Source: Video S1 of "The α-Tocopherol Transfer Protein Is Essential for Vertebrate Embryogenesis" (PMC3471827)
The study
The authors ask what the α-tocopherol (vitamin E) transfer protein, TTP, does in early zebrafish development. They inject 1–2 cell stage wild-type (Tropical 5D) embryos with antisense morpholinos that reduce TTP production and compare them with embryos given a standard control morpholino or not injected.

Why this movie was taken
To follow one embryo injected with the translation-blocking morpholino (TRN, printed "TRN MO") over the first day; a control-injected embryo is in a separate movie. Single panel, greyscale, apparently transmitted light, with no fluorescent marker described. The embryo sat in a well of a 384-well plate in fish water and was imaged once every 10 min on an automated imaging system. The printed label reads 6-24 hpf (hours post fertilization); the caption says 4–24 hpf, so the exact start is unsure. There is no running clock or stated scale. An arrow added by the authors during the movie marks the beginning eye-spot.

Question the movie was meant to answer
How does the form of an embryo given this morpholino change over the first day, and does any part develop abnormally, where and when?

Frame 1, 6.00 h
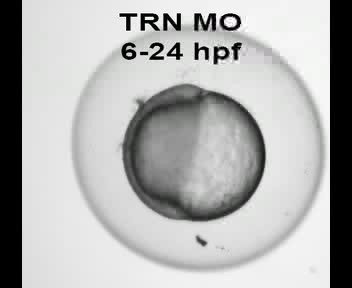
The embryo is in early gastrulation: its blastoderm has spread from the animal pole over about half of the yolk cell. The darker cell cap ends near the equator, leaving the vegetal yolk bare and brighter. The margin is thickened on both sides in profile, as expected of a germ ring where mesendoderm precursors internalize. The bulkier side is probably the embryonic shield, the dorsal organizer, although this view alone cannot prove it. This stage fits roughly 6 hpf at standard temperature, favouring the printed label over the caption's 4 hpf.

In normal zebrafish, the yolk syncytial layer and enveloping layer draw the blastoderm vegetally, while convergence and extension gather cells dorsally into the body axis. Brain, eyes, somites and tail follow within the day. The yolk supplies nutrients, including lipids and vitamin E, and TTP binds α-tocopherol and aids its transfer. The morpholino blocks new TTP translation but cannot remove protein already present, so any defect could emerge with a delay. The movie asks whether and where form then fails.

So far, the embryo looks intact inside its chorion, with a smooth outline and a coherent margin. Reduced TTP has therefore not visibly prevented epiboly from reaching this point.

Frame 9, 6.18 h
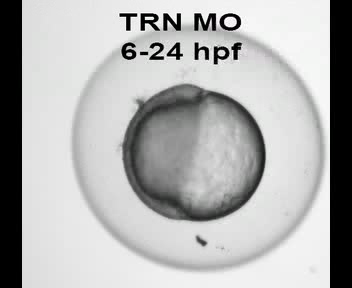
The embryo cannot be seen to move in this interval, because these frames repeat a single exposure: the blastoderm margin near the yolk equator and its two thickened profiles are the same picture throughout. Nothing here says whether cells were moving or still.

Even a margin that held its place at the next exposure would not point to a defect. In normal zebrafish, epiboly pauses near half coverage while the germ ring and shield form, as cells internalize and converge dorsally, and it then resumes at only around 15% of the yolk's height per hour. Internalization and convergence could be continuing here, but single cells are not resolved. The yolk remains intact and the margin unbroken, so the knockdown shows no visible effect at this moment. The informative test is whether the margin advances over the next hours and closes over the vegetal pole.

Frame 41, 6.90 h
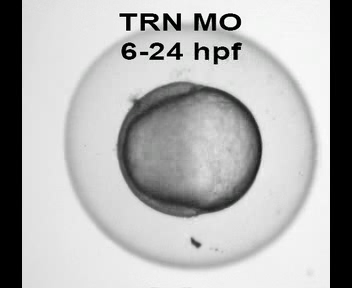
The blastoderm has resumed or continued epiboly modestly, while its thickened margin is being remodelled into a longer layer. The margin on the thinner side has moved vegetally, mostly early in the interval. The margin on the bulkier side has barely moved, so the edge now sits more evenly, just past the equator. A slight roll of the embryo could contribute to that levelling.

The compact bulge on the bulkier side has become a wedge extending from the margin toward the animal pole, and the yolk beneath it has a more tapered outline. In normal gastrulae, internalized mesendoderm migrates animalward beneath the epiblast while convergence adds cells dorsally, and both probably contribute here. This supports, without proving, that the wedge is dorsal.

The cell layer over the animal pole looks slightly thinner, as expected when deep cells intercalate and spread. Morphogenesis is therefore proceeding without visible tearing or yolk loss, with no clear knockdown defect yet.

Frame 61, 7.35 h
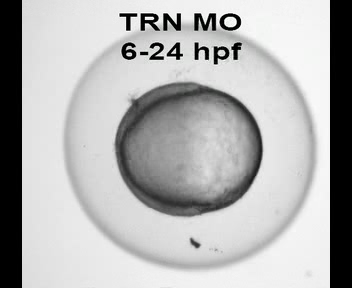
The blastoderm is continuing epiboly slowly, and its margin now covers roughly 60% of the yolk. Most of the visible advance comes at the end of the interval, especially on the thinner side, where the step at the margin also flattens. A small roll could explain part of so late a shift.

The wedge on the bulkier side is spreading into a longer, more even layer toward the animal pole, and the yolk beneath it is losing its angular shoulder. This fits continued animalward migration of internalized cells with dorsal convergence, though neither can be seen directly.

The whole embryo has also lengthened slightly along its animal–vegetal axis. In normal gastrulae, actomyosin tension in the yolk syncytial layer helps pull the enveloping layer vegetally and squeezes the yolk; this is probably at work here, although a change in viewing angle could mimic it. The yolk remains contained and coverage is near the normal range, so the knockdown still shows no clear defect.

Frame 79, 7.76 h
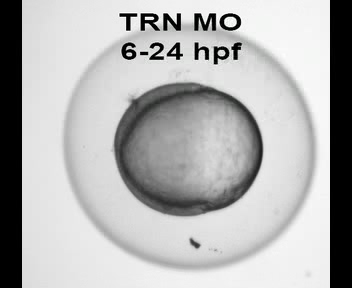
The blastoderm is redistributing its cells more than it is extending its edge. On the bulkier, probably dorsal side, the layer between the margin and the animal pole thickens slightly. The yolk boundary beneath it recedes inward, mostly in the second half of the interval, while the outer contour at the animal pole bulges out a little. This fits internalized mesendoderm reaching farther animalward, with convergence adding cells dorsally. A small roll could also bring a thicker sector into profile, and the separate layers are not resolved.

The opposite margin creeps vegetally, but coverage stays near 60–65%. In normal embryos at standard temperature, epiboly approaches 75% by 8 hpf, but this cannot be read as a lag. Only seven new exposures have passed since the start, about 1.2 h at the stated 10-minute interval, so the embryo is probably nearer 7.2 than 7.8 hpf and its coverage is then about as expected. The yolk stays contained and the blastoderm coherent, so neither pace nor tissue integrity yet shows a knockdown effect.

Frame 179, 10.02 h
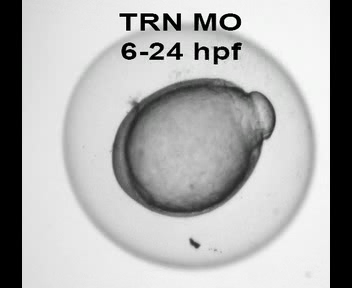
The blastoderm is carrying epiboly toward closure, and its margin is now tightening around the remaining yolk like a drawstring. An indentation forms first on one side, already by about 8.1 h, then on the other around 9.3 h. By 9.6 h the bare yolk bulges through a narrow neck, and this knob shrinks by 10 h. The whole embryo also tilts, so its long axis has turned.

In normal gastrulae, an actomyosin band in the yolk syncytial layer constricts once past the equator. Here constriction probably squeezes yolk outward faster than the blastoderm covers it. The pale, creased band behind the neck may mean deep cells trail the leading edge, but the layers are not resolved.

The control embryo stays round while its margin passes the equator and nears the vegetal pole, without this waist, although its final closure turns out of profile. The pronounced pinching could therefore be an early knockdown effect. A precedent is the betty boop mutant, in which loss of MAPKAPK2 from the yolk cell makes the margin constrict too early (PMC2652113), though there the yolk bursts. The pace is not clearly slow: only 17 new exposures have passed, under 3 h at the stated interval. Meanwhile the layer near the animal pole thickens into a crescent, probably the prospective head, and no yolk leaks.

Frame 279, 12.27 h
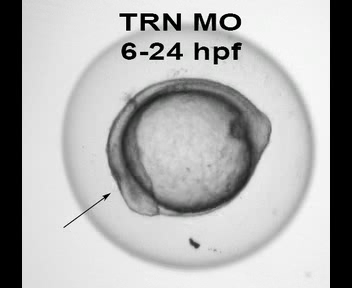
The embryo completes epiboly and moves from gastrulation into building its body axis. The bare yolk knob disappears by about 10.3 h with no yolk spilled around the embryo, so the blastoderm most likely enclosed it. The pinching therefore did not stop closure, and 19 exposures from a shield-like stage, about 3.2 h at the stated interval, is not late. It remains unusual, since the control's outline shows no such waist.

The tail bud then swells at the closure site, slowly and steadily from about 10.8 h, while a dark inward bulge develops in the yolk beneath it, perhaps gathered deep cells or cytoplasm. The dorsal tissue thickens into a layered band linking tail bud to head, and the ventral side stays thin. Convergence and extension probably drive this, with the neural keel and notochord forming, though somites are not clear.

The head enlarges from about 11.1 h, gaining a blunt anterior end. The authors' arrow marks the beginning eye-spot there; in normal embryos optic vesicles bulge from the forebrain during early somite stages. With reduced TTP, the embryo has still established head, trunk and tail.

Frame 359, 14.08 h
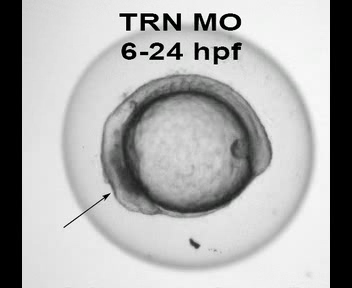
The embryo is segmenting its trunk and extending its tail while the head begins to look abnormal. Regular transverse stripes emerge in the dorsal trunk from about 12.9 h and sharpen by 14.1 h, so paraxial mesoderm is forming somites. The control takes about as many exposures from shield to first somites, so this early pace looks normal. The tail bud advances steadily around the yolk, and a groove undercuts its tip late in the interval.

The inward bulge beneath the tail bud becomes a rounded structure. Kupffer's vesicle, the ciliated left–right organizer, is an unlikely identity: the bulge began well before any somite and projects into the yolk, whereas in the control a dark lens in the expected place, close to the tail-bud tip, appears only after several somites. An inclusion at the yolk surface is more likely.

In the head, dark tissue appears near the eye-forming region around 13.2 h and spreads, while the blunt anterior end flattens and its outline becomes uneven. Dying cells could scatter light this way, but thickening or a slight roll could also darken it. The control's head is pale at matching somite stages, which makes this the first good candidate knockdown defect. A small dark hook also separates from the surface at the junction of hindbrain and trunk from about 13.5 h; its identity is unknown.

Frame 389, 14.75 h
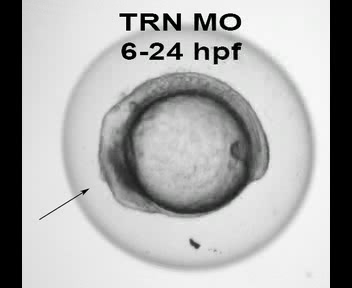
The dark tissue in the head is becoming more extensive and continuous, while the rest of the axis keeps growing. It fills in gradually through the interval along the deep side of the head, against the yolk, leaving a paler layer over it and a clear zone toward the hindbrain. The head also deepens as the yolk boundary beneath it recedes. The dark tissue's persistence makes a brief shift in view less likely, and dying cells that scatter light remain a good candidate. Normal thickening of the brain and eye primordia would also darken a transmitted-light view, so cell death is unproven, but the control's head is far more transparent at a comparable somite stage.

Dorsal trunk tissue thickens, and the tail bud rounds up as the groove beneath its tip deepens, consistent with continued axis growth. Somite stripes look less crisp, but a small roll or focus change could do that. The rounded body at the yolk surface persists near the tail bud. Any knockdown defect therefore still appears confined to the head, with no gross failure of posterior growth.

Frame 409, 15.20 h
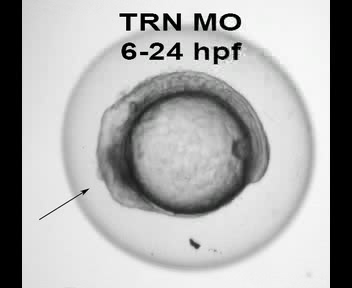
The embryo keeps extending its axis slowly, while the dark tissue in its head persists without clearly spreading along the axis. The tail bud tip creeps a little farther around the yolk and stays rounded, as expected if posterior progenitors are still supplying new trunk and tail. The rounded body at the yolk surface remains near it; its less distinct rim in the last frame coincides with a softer image, so this is not evidence that it is collapsing.

In the head, the outer surface moves slightly outward and the dark zone reaches closer to it at mid-head, leaving a thinner pale covering there. The brain and eye primordia may be thickening, or opaque, dying cells may be accumulating outward; a small roll could also contribute. The control, about as many exposures after its first somites, shows an outlined oval eye primordium with a central slit in a translucent head. Here that region holds only opaque tissue without such an outline. Dense normal tissue is therefore a weaker explanation, although death is not shown. The yolk stays intact, so any defect still looks confined to the head.

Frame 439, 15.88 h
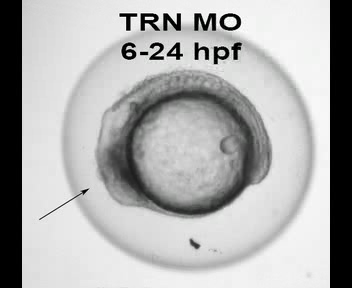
The embryo is probably rolling slightly while its trunk keeps segmenting. Between 15.32 and 15.43 h the dark bulge beneath the posterior body switches abruptly to a clear, rimmed sphere lying inside the yolk's outline, then stays nearly unchanged. So sudden a step, followed by stability, fits the body turning better than growth, although movement of the sphere itself is possible. A muscle twitch is unlikely, since normal embryos begin spontaneous contractions only at about 17 hpf.

This view supports an inclusion at the yolk surface rather than Kupffer's vesicle: that organ normally sits close to the tail tip, whereas this sphere lies well anterior to it and projects into the yolk. A vacuole or droplet is likely, and its contents are unknown.

Block-like somites stand out more clearly in the dorsal trunk by the end, supporting continued segmentation, while the tail tip barely advances. The head's dark tissue persists through the apparent turn, making it unlikely to be only a viewing effect. Whether it is dying cells or dense tissue remains unresolved.

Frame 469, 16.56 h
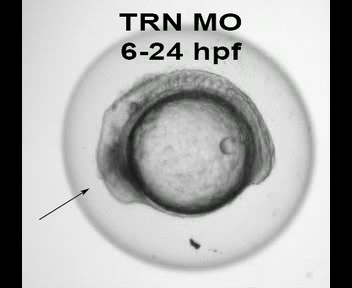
The embryo's posterior body is deepening outward from the yolk rather than advancing around it. From about 16.2 h the outer side of the tail bud gradually bulges and becomes more angular, while its tip stays almost in place. Continued supply of posterior cells and elongation of the axial tissue probably drive this as the tail bud prepares to lift from the yolk, although a slight roll could contribute. The trunk keeps its block-like somites, and the sphere at the yolk surface hardly changes, so it is not visibly growing or collapsing.

At the anterior end, the notch between head and yolk sharpens slightly, perhaps because the head is lifting or the tissue is being reshaped. The dark tissue stays dense at mid-head but pales toward the anterior lobe, so it is not spreading; part of it may be thinning or turning out of profile. The surface behind the head looks rougher. Shed or dying cells could produce that texture, but individual cells are not resolved. The contrast between an abnormal-looking head and a growing trunk therefore holds, with the cause still unproven.

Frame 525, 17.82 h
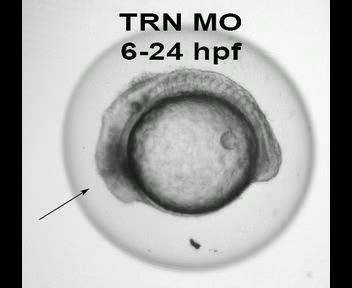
The embryo is freeing its tail bud from the yolk while the tissue behind its head deteriorates. The posterior body swells outward steadily, and its blunt tip lifts slightly as the notch beneath it sharpens. Lengthwise streaks in it probably mark the extending notochord and neural tube. Block-like somites now reach farther toward the tail, so segmentation continues. The yolk is still rounded, which is not yet a delay: at a comparable number of exposures after its first somites, the control also lifts its tail bud and has no clear yolk extension.

On the dorsal surface behind the head, the roughness builds gradually into a raised, granular fringe. Dying or extruded cells fit this better than a roll, since the neighbouring trunk stays smooth-edged, but cell death is not shown directly. My view of a defect confined to the head therefore looks too narrow: it probably includes the hindbrain or neck region. The dark head tissue persists, with no clear eye cup or brain subdivisions visible.

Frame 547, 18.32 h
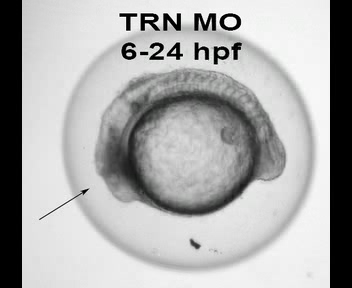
The embryo is lifting its tail bud farther off the yolk as the posterior axis keeps elongating. The bud pushes outward a little in nearly every step, its tip becomes rounder, and the notch beneath it deepens, so steady growth fits better than a twitch. Posterior progenitors and the extending notochord probably drive this. Rounded somite blocks stand out closer to the tail, consistent with continued segmentation, while the yolk remains almost spherical with no clear yolk extension.

The sphere in the yolk shifts slightly dorsally and its rim becomes less complete, perhaps through a small roll, so its identity stays open.

Behind the head, the granular fringe now looks lower and smoother. Loose cells may have detached or the view may have turned, so my reading of progressive deterioration there was too strong. The dark head tissue persists and the indentation beside the eye-spot region sharpens slightly, still without a recognizable eye cup. The head abnormality is therefore better supported than spreading tissue loss.

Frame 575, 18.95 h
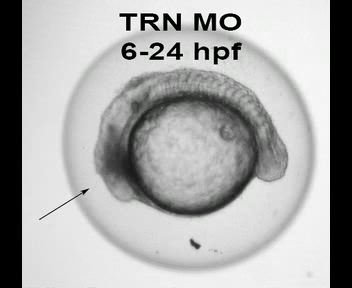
The embryo keeps lengthening its posterior axis slowly, while the head still does not take on recognizable eye or brain form. The tail bud advances slightly outward and tailward in small steps, and its free tip becomes blunter and more squared. Posterior progenitors probably continue to feed the tail as the axial tissue extends. Somite blocks remain distinct toward the tail. Fine, closely spaced cross-striations in the mid-trunk, next to the yolk, look clearer; they may be stacked notochord cells, known in normal embryos for a stack-of-coins arrangement, although a focus change could also reveal them.

The head's dark zone deepens gradually against the yolk, while the most anterior lobe stays paler and becomes a little smoother. Opaque, dying cells or compact tissue would both fit, so the cause is still open. The fringe behind the head persists without obvious further loss, and the yolk remains round. The yolk sphere shifts subtly and regains more of its rim, so the earlier incomplete rim was not a sign of breakdown.

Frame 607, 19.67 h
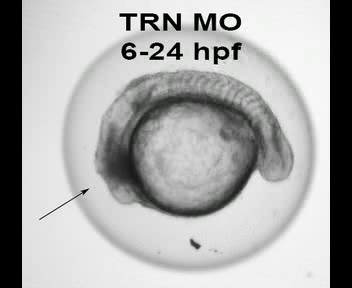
The embryo is separating its tail further from the yolk and may be starting to reshape the yolk beneath the posterior trunk. The tail moves outward in small steps, its squared tip rounds again, and the notch beneath it deepens. From about 19.3 h, the yolk loses its round outline there and tapers toward the tail base while a shaded zone grows around the yolk sphere. In normal embryos, the posterior yolk narrows into the yolk extension as the trunk straightens, so this may be a late, weak start: the control, about as many exposures after its first somites, already has a distinct extension. A slight roll could contribute.

Somites become crisper arcs toward the tail, and dark lengthwise streaks sharpen within it, probably axial tissue flanked by paraxial mesoderm. The mid-trunk striations fade from view, so their identity as notochord cells remains unconfirmed.

The head's dark zone darkens further and extends toward the anterior lobe, which becomes more uneven and mottled, without an eye cup or clear brain subdivisions. This fits continued cell death or disordered tissue. However, the control's head also begins to darken at about this stage, so added opacity now says less than the absent eye form.

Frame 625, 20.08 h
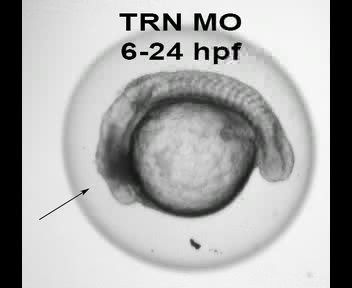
The embryo changes little over these 25 minutes, holding the form it had reached rather than making a new morphogenetic step. The posterior yolk keeps its tapered shoulder toward the tail base, and the shading around the yolk sphere remains. This persistence makes a passing roll less likely and modestly supports slow yolk reshaping, but no tubular yolk extension has formed. The control has an obvious extension at a comparable number of exposures after its first somites, so posterior yolk shaping lags in this embryo whichever clock is right.

The tail shifts outward only marginally, and its somites blur only with a softer last image, so segmentation is not visibly being lost. The pose stays almost constant. That says nothing about motility: at the stated 10-minute interval the embryo would be only about 16 hpf, before spontaneous twitching normally starts, and such sampling would miss brief contractions anyway.

In the head, the dark zone persists without obvious spreading, while a small rounded pale patch becomes clearer in the anterior lobe. It could be a fluid space or surviving tissue, but it is not a recognizable eye cup.

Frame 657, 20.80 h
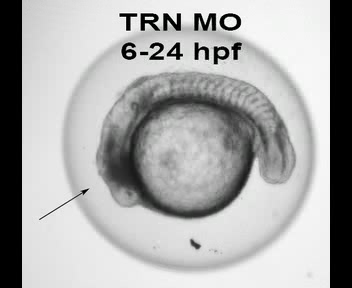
The embryo is probably rolling slightly while its trunk continues to mature. Between 20.19 and 20.32 h, the yolk sphere loses its round profile and merges into a shaded patch nearer the posterior edge, then largely stays so. A step this abrupt, with somites sharpening at the same time, fits a small turn better than the sphere breaking down. The posterior yolk also looks rounder by the end, so I gave its tapered shoulder too much weight as evidence of yolk-extension formation.

The somites now read as clear, curved segments, and the tail gains only slightly.

Near the hindbrain–trunk junction, the small hooked structure first seen at about 13.5 h stands out as a ring. Its place would suit an otic vesicle, but it has been traceable since somites were only beginning, long before an otic vesicle normally exists (studied from about 18 somites in PMC4256275). It is therefore more likely a fold or clump at the front edge of the trunk tissue, and weak evidence of ear patterning. Farther forward, a dark spot develops within the anterior lobe's pale patch. It could be clustered dying cells or a rudimentary eye structure, but no organized eye cup is visible and the head's dark zone persists.

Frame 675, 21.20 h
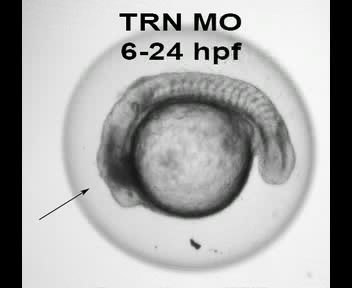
The embryo largely holds its form over these 24 minutes, with trunk and tail maintained and no new recovery or collapse in the head. The tail tip gains almost nothing, and the somites remain distinct curved blocks until a softer image at about 21.14 h blurs them slightly. The yolk stays nearly spherical, with the shaded patch near its posterior edge still in place, so no yolk extension has formed. The control, at a comparable number of exposures after its first somites, has a long extension and a curled tail, so posterior shaping is clearly behind here.

The ring at the hindbrain–trunk junction persists and becomes fainter only as the image softens. In the anterior lobe, the dark spot remains but the end flattens gradually and the pale patch becomes less distinct. Disordered or dying tissue may be settling there, though a small tilt could contribute. The spot's persistence makes it a real structure, but it gains no lens or cup form, and the dark head tissue neither clears nor spreads.

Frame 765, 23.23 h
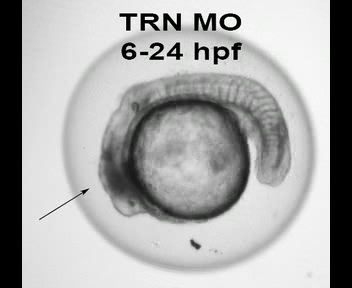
The embryo is still segmenting and separating its tail from the yolk, while its head remains poorly formed. Somite boundaries sharpen into narrow, bent lines and reach into tail tissue that earlier showed mainly lengthwise streaks. The cleft beneath the tail deepens toward its base, but the tip hardly advances, so separation now outpaces visible elongation. There is still no tubular yolk extension, which the control forms well before this many exposures have passed since its first somites, so posterior form lags.

The ring at the hindbrain–trunk junction stays in place and is clearer, without growing or gaining otoliths that would identify it as an ear. From about 21.9 h the dorsal outline near it becomes stepped, perhaps through uneven neural growth or tissue loss. Farther forward, the dark zone persists and becomes patchier, paling on its hindbrain side; the anterior lobe protrudes slightly, but its dark spot gains no lens or cup form.

A thin, uneven layer appears along the yolk beneath the head, possibly hatching-gland or pericardial tissue, or loosening surface cells. The yolk's shaded patch drifts gradually inward, so a slow roll probably contributes, while the yolk stays intact.

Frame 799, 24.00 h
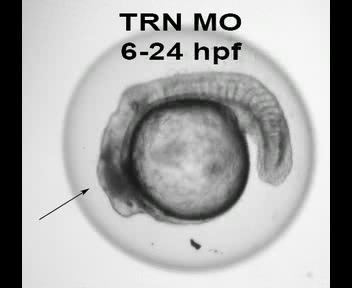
The embryo ends the movie with its trunk and tail maintained and its head still unformed, changing only slightly over these last 46 minutes. The tail barely lengthens, but its dark core stands out a little more from the paler rim around the tip; the rim may be early fin fold, with axial tissue condensing inside. Somite boundaries persist, and the cleft under the tail no longer deepens clearly. The yolk flattens slightly near the tail base, but no tubular extension forms.

The dark head tissue and small anterior spot remain, with no eye cup, lens or clear brain subdivisions. The final age is uncertain: about 80 exposures at the stated 10 minutes make 13 h, which from 6 hpf gives about 19 hpf rather than 24. The missing eye does not depend on that, because the control outlines its eye primordium within ten exposures or so of its first somites. The thin layer beneath the head persists and looks slightly more separate from the yolk, perhaps pericardial.

Overall, epiboly and axis formation succeeded, while forebrain and eye development failed from soon after the first somites, and the yolk extension never formed. Reduced TTP could have deprived this tissue of vitamin E, leading to death or failed growth; other work links ttpa knockdown to brain and eye defects and death by 24 hpf (PMC7506018). One treated and one control embryo cannot establish the cause.

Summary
The embryo built its body axis from a spreading blastoderm, but its head did not form normally. At the start the blastoderm covered about half of the yolk. In normal gastrulae, yolk syncytial and enveloping layers drive epiboly while internalization and convergence build the axis. Here the margin tightened from about 8.1 h, pinched the bare yolk into a knob by 9.6 h, and probably enclosed it by 10.3 h.

From 10.8 to 12.3 h the tail bud swelled and the head enlarged. Somites appeared from about 12.9 h, after about as many exposures as in the control, and the tail lifted off the yolk from about 17.8 h, still segmenting at 23 h. Dark tissue appeared in the head around 13.2 h and spread until about 15 h. It then paled toward the front and deepened again from about 19 h. At the end the embryo had a segmented trunk and a free tail, but no recognizable eye cup, clear brain subdivisions or yolk extension. TTP normally aids α-tocopherol transfer; its loss may have killed or stunted head cells, but neither vitamin E nor cell death was measured.

These hours stretch about 80 exposures over the printed 6–24 hpf. At the stated 10 minutes each, the movie lasts about 13 h and ends near 19 hpf.

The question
The movie answers this largely for form, not for cause. The head, especially the forebrain and eye region, develops abnormally: opaque tissue appears soon after the first somites (about 13.2 h), and no eye cup forms by the end. The control's head is still pale at matching somite stages and shows an outlined eye primordium about ten exposures after its first somites. The control's head also darkens later, so the early darkness and missing eye are the evidence, not late opacity. Gastrulation and axis formation succeed at a normal pace. The posterior body is also affected: the control has a clear yolk extension about 27 exposures after its first somites, while this embryo has none after nearly 50. With one embryo of each kind, an uncertain clock and no cell-death marker, the movie cannot attribute these changes to TTP loss, although other work reports brain and eye defects after ttpa knockdown (PMC7506018).

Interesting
First, the closing blastoderm squeezes the yolk into a knob (10.02 h), while the control stays round, though its last closure is out of profile. Constriction may outrun spreading of the deep cells; in betty boop mutants, loss of yolk-cell MAPKAPK2 causes premature constriction (PMC2652113). The knob is clear, its cause uncertain. Imaging actin and nuclei in several knockdown and control embryos, with TTP mRNA rescue, would test this.

Second, the yolk remains nearly spherical without a tubular extension, although the tail is free and segmented. Yolk shaping may be separable from axis growth. Knocking down the retinol carrier Rbp4 in the yolk syncytial layer also shortens or abolishes the extension (PMC2198918), and ttpa is expressed in that layer (PMC7506018), so a yolk role for TTP is a fair guess. I am fairly sure of the shape, less of its meaning. Knockdown restricted to the yolk syncytial layer, with somite counts against matched controls, would test it.

Third, a small ring lies at the hindbrain–trunk junction. It resembles an otic vesicle, but it can be followed back to a hook at about 13.5 h, when somites were only beginning, which is too early for an ear vesicle. It may be a fold or clump of tissue, and my confidence in any identity is low. Staining for otic (pax2a), hindbrain (krox20) and eye-field (rx3) genes, plus TUNEL for dying cells, would identify it and separate failed patterning from later death.

